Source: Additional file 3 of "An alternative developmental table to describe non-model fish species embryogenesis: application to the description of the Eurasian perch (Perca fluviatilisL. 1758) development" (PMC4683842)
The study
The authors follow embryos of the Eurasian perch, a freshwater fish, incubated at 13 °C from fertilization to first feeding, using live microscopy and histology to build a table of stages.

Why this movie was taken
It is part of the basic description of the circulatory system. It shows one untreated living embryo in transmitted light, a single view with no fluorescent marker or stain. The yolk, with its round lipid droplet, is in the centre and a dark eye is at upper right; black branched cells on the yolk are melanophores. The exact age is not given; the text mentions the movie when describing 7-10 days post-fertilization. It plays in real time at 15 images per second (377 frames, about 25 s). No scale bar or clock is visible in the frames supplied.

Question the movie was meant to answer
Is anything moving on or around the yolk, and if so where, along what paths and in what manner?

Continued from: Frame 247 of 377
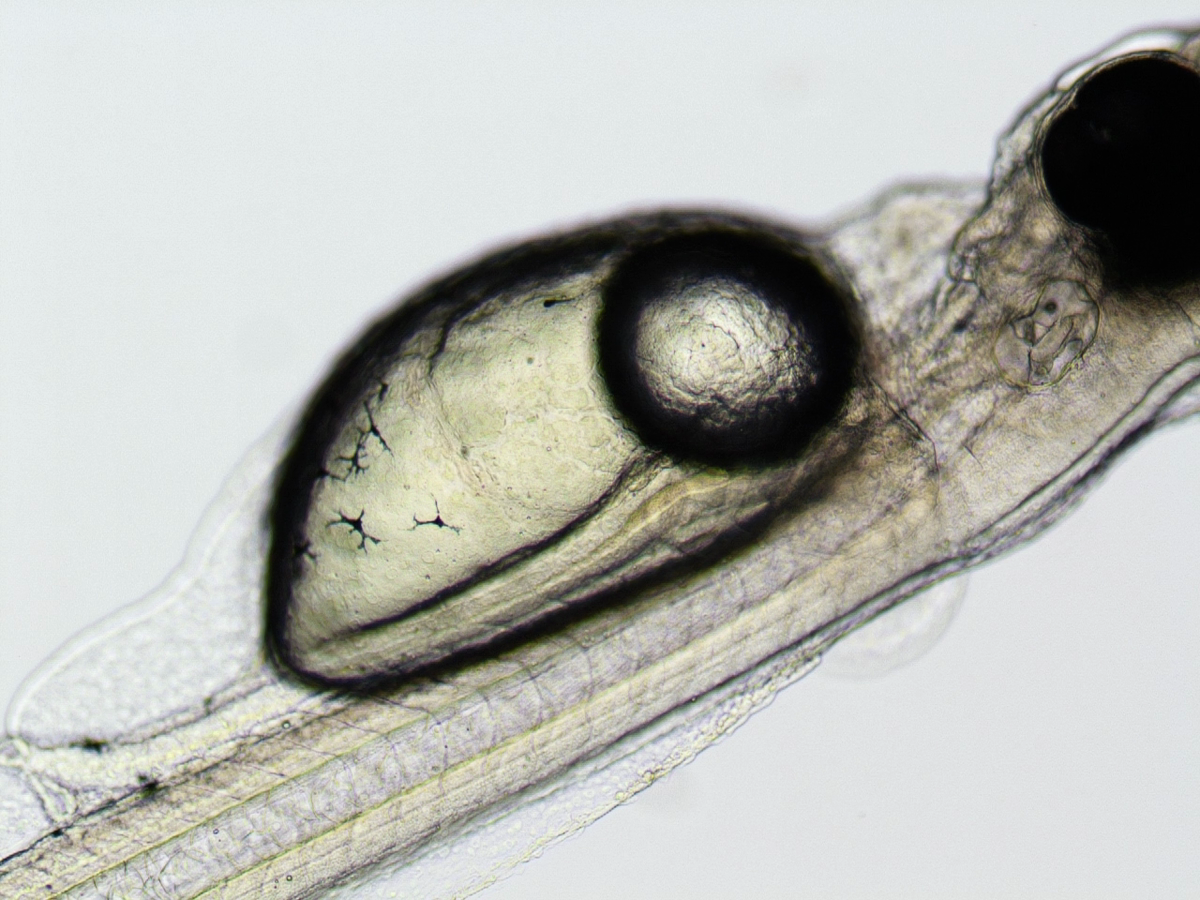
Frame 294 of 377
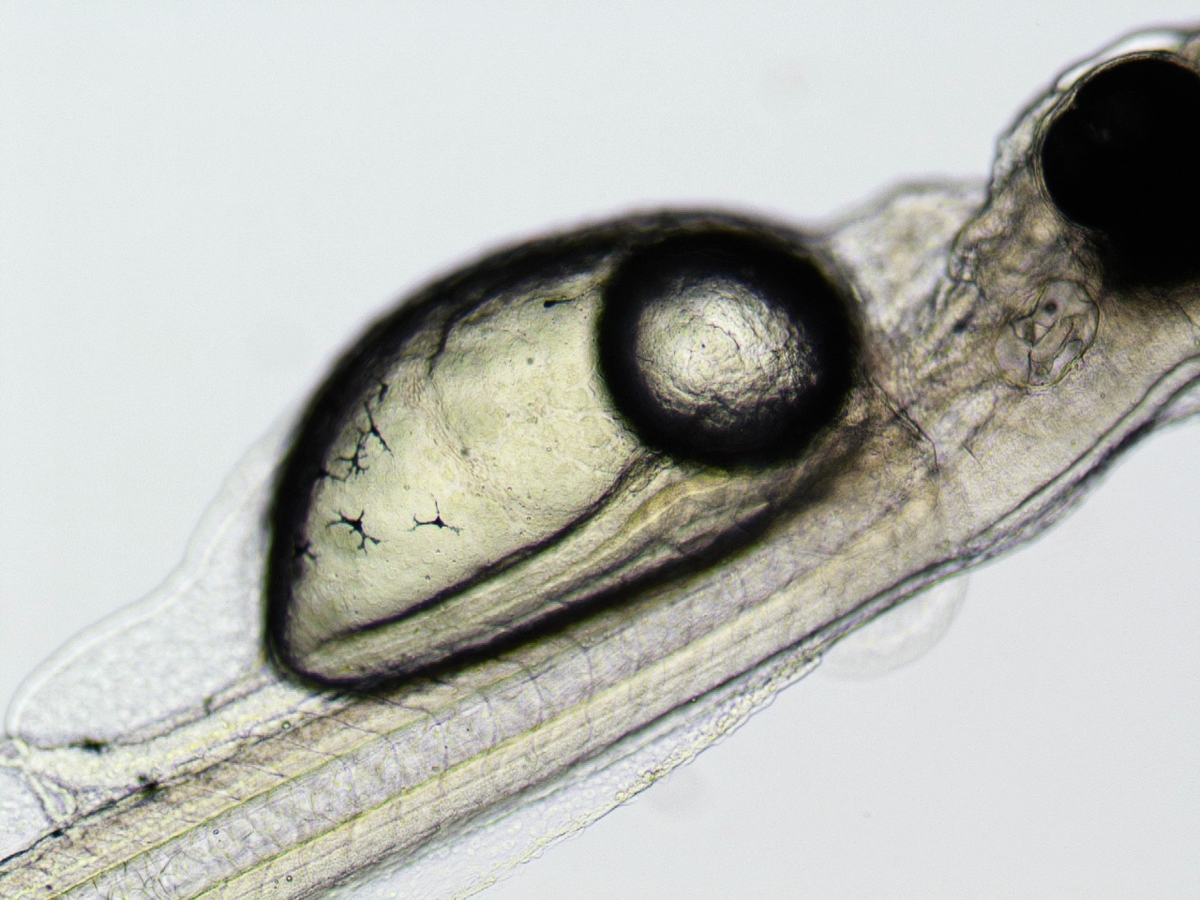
A cell or small clump drags in the narrow side channel while the rest of the yolk's blood flows on. It travels at the usual pace at first, then falls to less than half of it partway along, without stopping or turning back. The broad channel beside it keeps its speed, so the delay is local. The cell is probably rubbing against the wall at a tight place, or has partly filled the vessel; neither can be seen directly. Parallel paths of this kind let total flow continue when one small vessel is partly blocked.

Broad channel and mesh keep their courses, with blood moving from the gut side and the droplet's border toward the belly edge. The heart beats between three and four times in 3.1 seconds.

The creases and the dark dot over the droplet stay in place, as do the melanophores. Trunk, fin and gut wall do not contract.

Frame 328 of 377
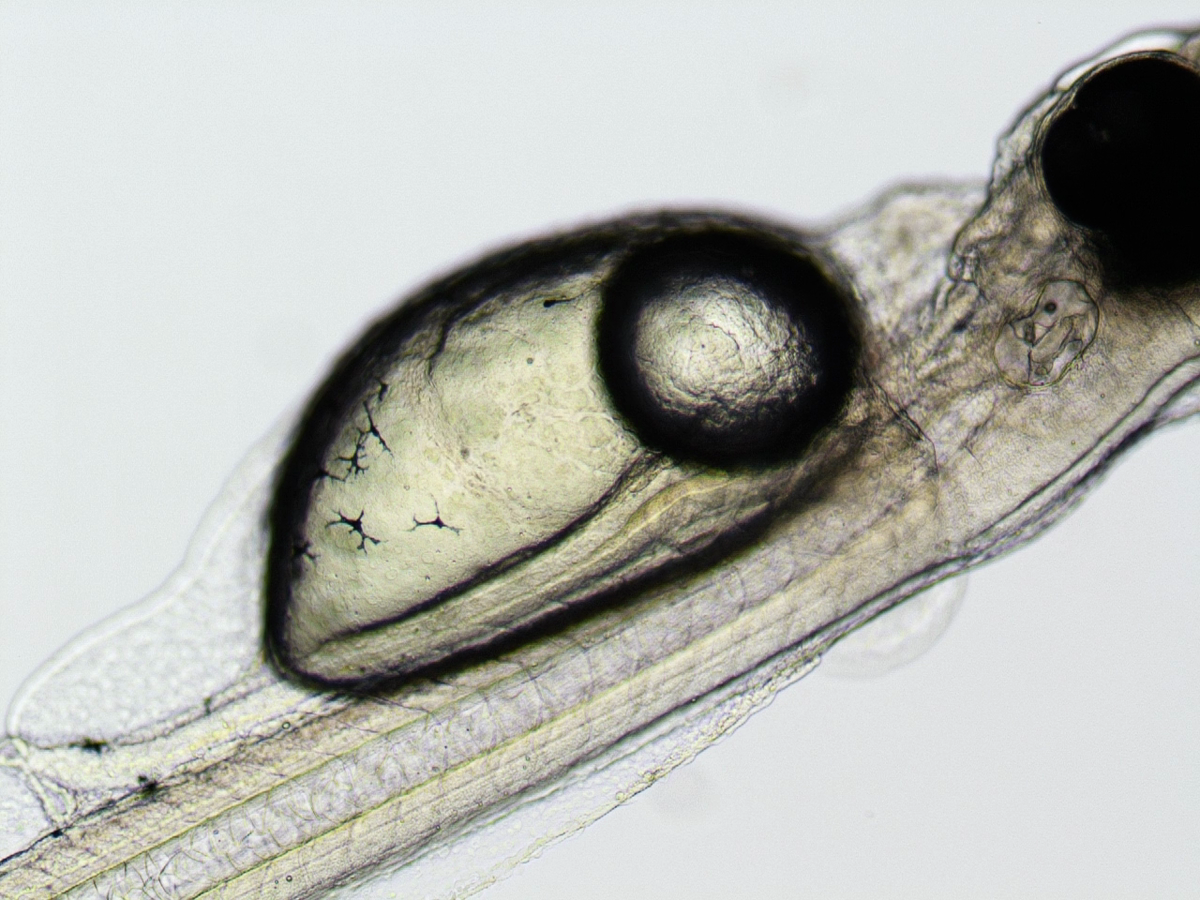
Flow in the gut vessel falters while the heart beats on. Its cells had been running headward at about a fifth of a droplet diameter per second; within about a second near the end of this interval they brake to a crawl along most of the gut. The trunk vein and the broad yolk channel keep moving, and the heart makes between two and three beats at an unchanged rate. The change is therefore regional, not a failure of the pump. Less arterial supply to the gut, a jam of cells downstream, or a rise in outflow resistance could each do this, and nothing here separates them. The gut wall shows no contraction that would squeeze the vessel.

Blood still crosses the yolk from gut side to belly edge. Its speed holds through each beat, whereas aortic cells surge and pause, so the yolk's venous flow remains smooth.

The focus begins to sink again at the end, which softens the channel's grain.

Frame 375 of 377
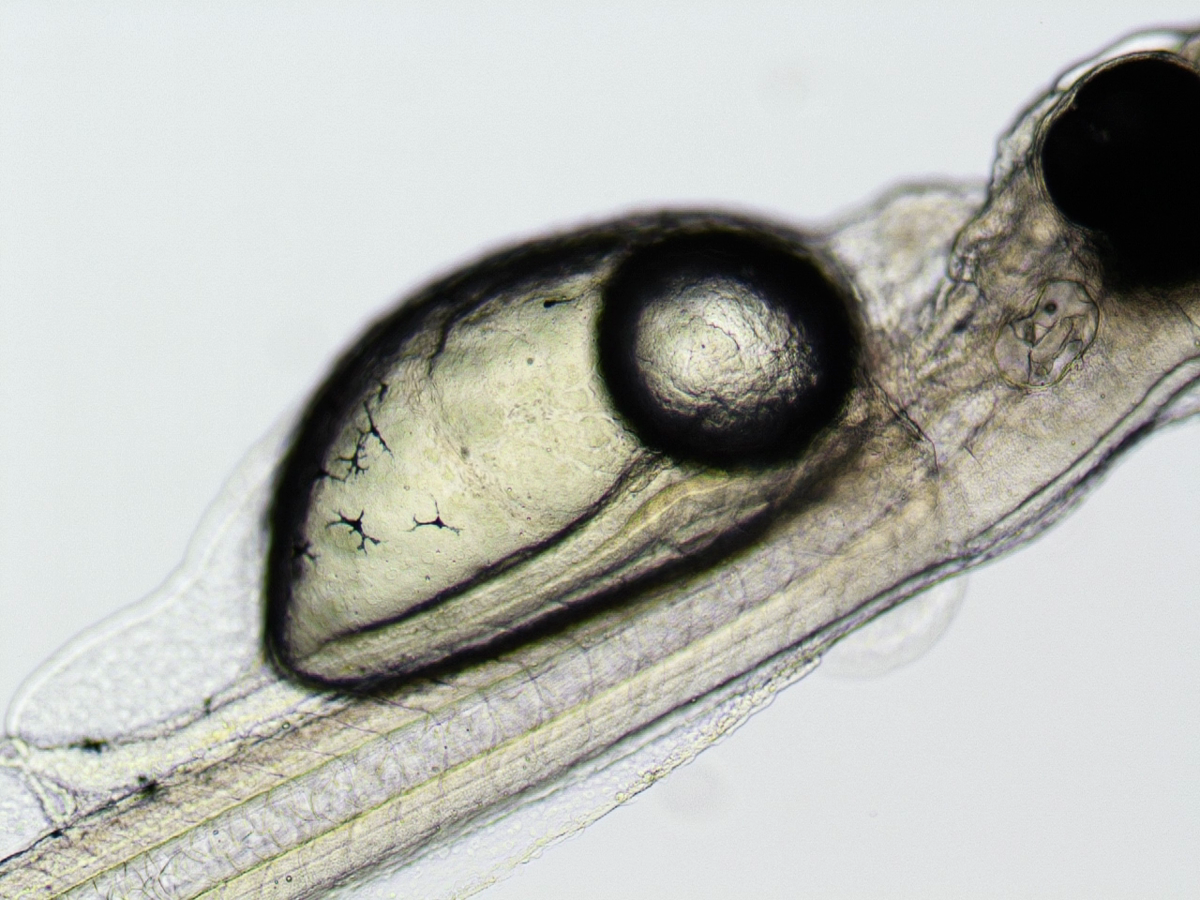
Blood in the gut vessel stays close to standstill along most of the gut. Its cells creep headward at less than a twentieth of a droplet diameter per second, and single dark cells can be followed for the whole three seconds. The vein in the trunk still carries blood toward the head, and the heart beats between three and four times. Pump and main venous return therefore persist while one tributary idles.

The yolk channels keep their direction. The broad one is somewhat slower close to the gut than before, as it might be if it receives less gut blood, but the link between the two vessels is hidden and the change is modest. Its smoother grain early in the interval comes with a passing change of focus, during which the melanophores soften too, so it does not mean fewer cells.

Trunk, fin and gut wall stay still. The circulation is thus continuous over the yolk while differing between regions.

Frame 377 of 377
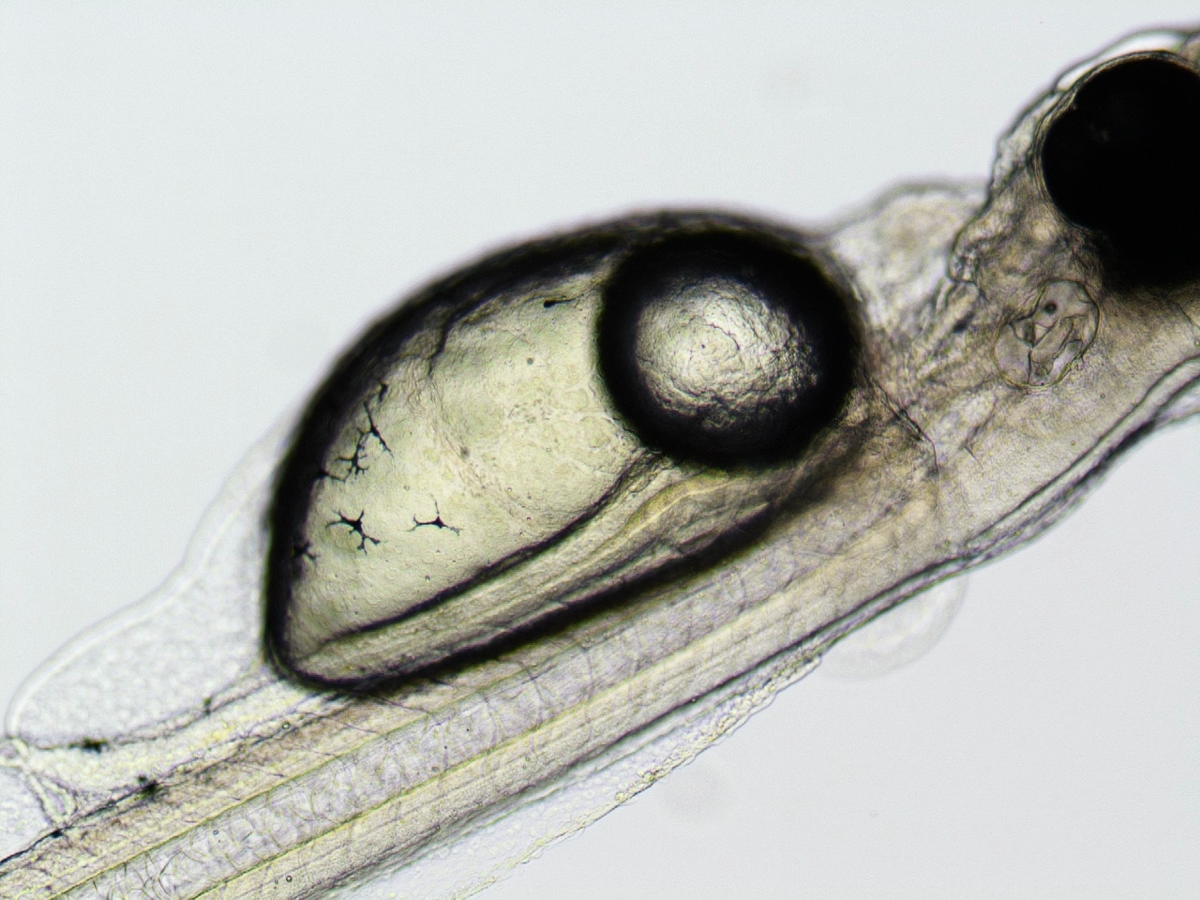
Blood still moves over the yolk at the last moment. Only two of these three frames are distinct, because the last repeats the one before it, yet that single step shows cells shifting along every main route: from gut side toward belly edge in the broad channel, away from the droplet's border in the mesh, and toward the head beside the droplet. The movement is a few thousandths of a droplet diameter in the slowest mesh vessel and about a hundredth in the broad channel near the gut. Steps this small keep each cell recognisable from one image to the next.

So brief a step spans only about a tenth of a heartbeat, so it says nothing about the rhythm. Trunk, fin and melanophores keep their positions, and the droplet and its creases are unchanged. The movement is confined to the vessels, as flowing blood should be.

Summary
The embryo still feeds on yolk, and its circulation is fully running. The heart, between droplet and jaw, beats about 64 times a minute (27 beats in 25 s) at a nearly constant rate. In the trunk, the aorta sends cells toward the tail in one surge per beat, and a vein, probably the posterior cardinal, returns them toward the head steadily. A vessel along the gut, probably the subintestinal vein, runs headward to the probable liver beneath the droplet. Over the yolk, a broad vitelline channel, a narrow side channel and a finer mesh carry individually visible cells.

Two local changes stand out. A cell in the side channel slows to less than half its pace at about 18 s. Flow along the gut drops from about a third of a droplet diameter per second early on to a fifth by 15–19 s, then brakes to almost nothing at about 21 s and stays there, while heart, trunk vein and yolk channels continue. Trunk, fin and gut wall make no visible contraction, and the melanophores keep their branches. Focus shifts at about 12–13 s and 21–23 s alter the sharpness of the grain, not the flow.

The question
Yes, blood cells move on and around the yolk. In the broad channel they come from the gut side, near the droplet's border, sweep back across the flank and turn to the belly edge of the yolk. They slow from about a sixth to less than a tenth of a droplet diameter per second along the way. In the mesh they leave the droplet's border, divide at a fork, and join either the broad channel or the belly edge. Beside the droplet they curve around its belly side toward the head, probably to the heart's inflow. Yolk flow is continuous: its speed shows no detectable change with the heartbeat, whereas aortic flow surges and nearly stops each second. Absolute speeds are unknown because there is no scale. The join between gut vessel and yolk channel is hidden, as are the final stretch into the heart and the order of its chambers.

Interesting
1. Gut flow almost stops within about a second while the heart keeps its rate (clear). Arterial supply to the gut may have fallen, cells may have jammed downstream, or outflow resistance may have risen. Longer recordings would show whether it restarts, and labelling vessel walls and blood cells together would separate narrowing from a jam. Handling or warming under the microscope should be checked in siblings.

2. The pulse is strong in the aorta and undetectable on the yolk (clear). Resistance and compliance in the vessels between them probably smooth it. Faster recording with the vessel walls labelled, at several heart rates, would show where the pulse is lost.

3. The broad channel, trunk vein and heart region are faintly redder than the nearby yolk, which is compatible with haemoglobin in the blood (moderate confidence, because focus fringes and pigment also tint tissue). Staining with o-dianisidine would test it.

4. Melanophores cluster on the rear yolk and are sparse around the droplet (clear). The main channels run mostly outside the cluster. Time-lapse of their arrival with vessel imaging would test whether vessels, or a migration route, set their positions.

5. The pectoral fin and trunk made no visible movement over 25 s. The motor system may be immature, or the embryo may be resting or anaesthetised; handling is not stated. Touch tests and longer recordings without anaesthetic would distinguish these.

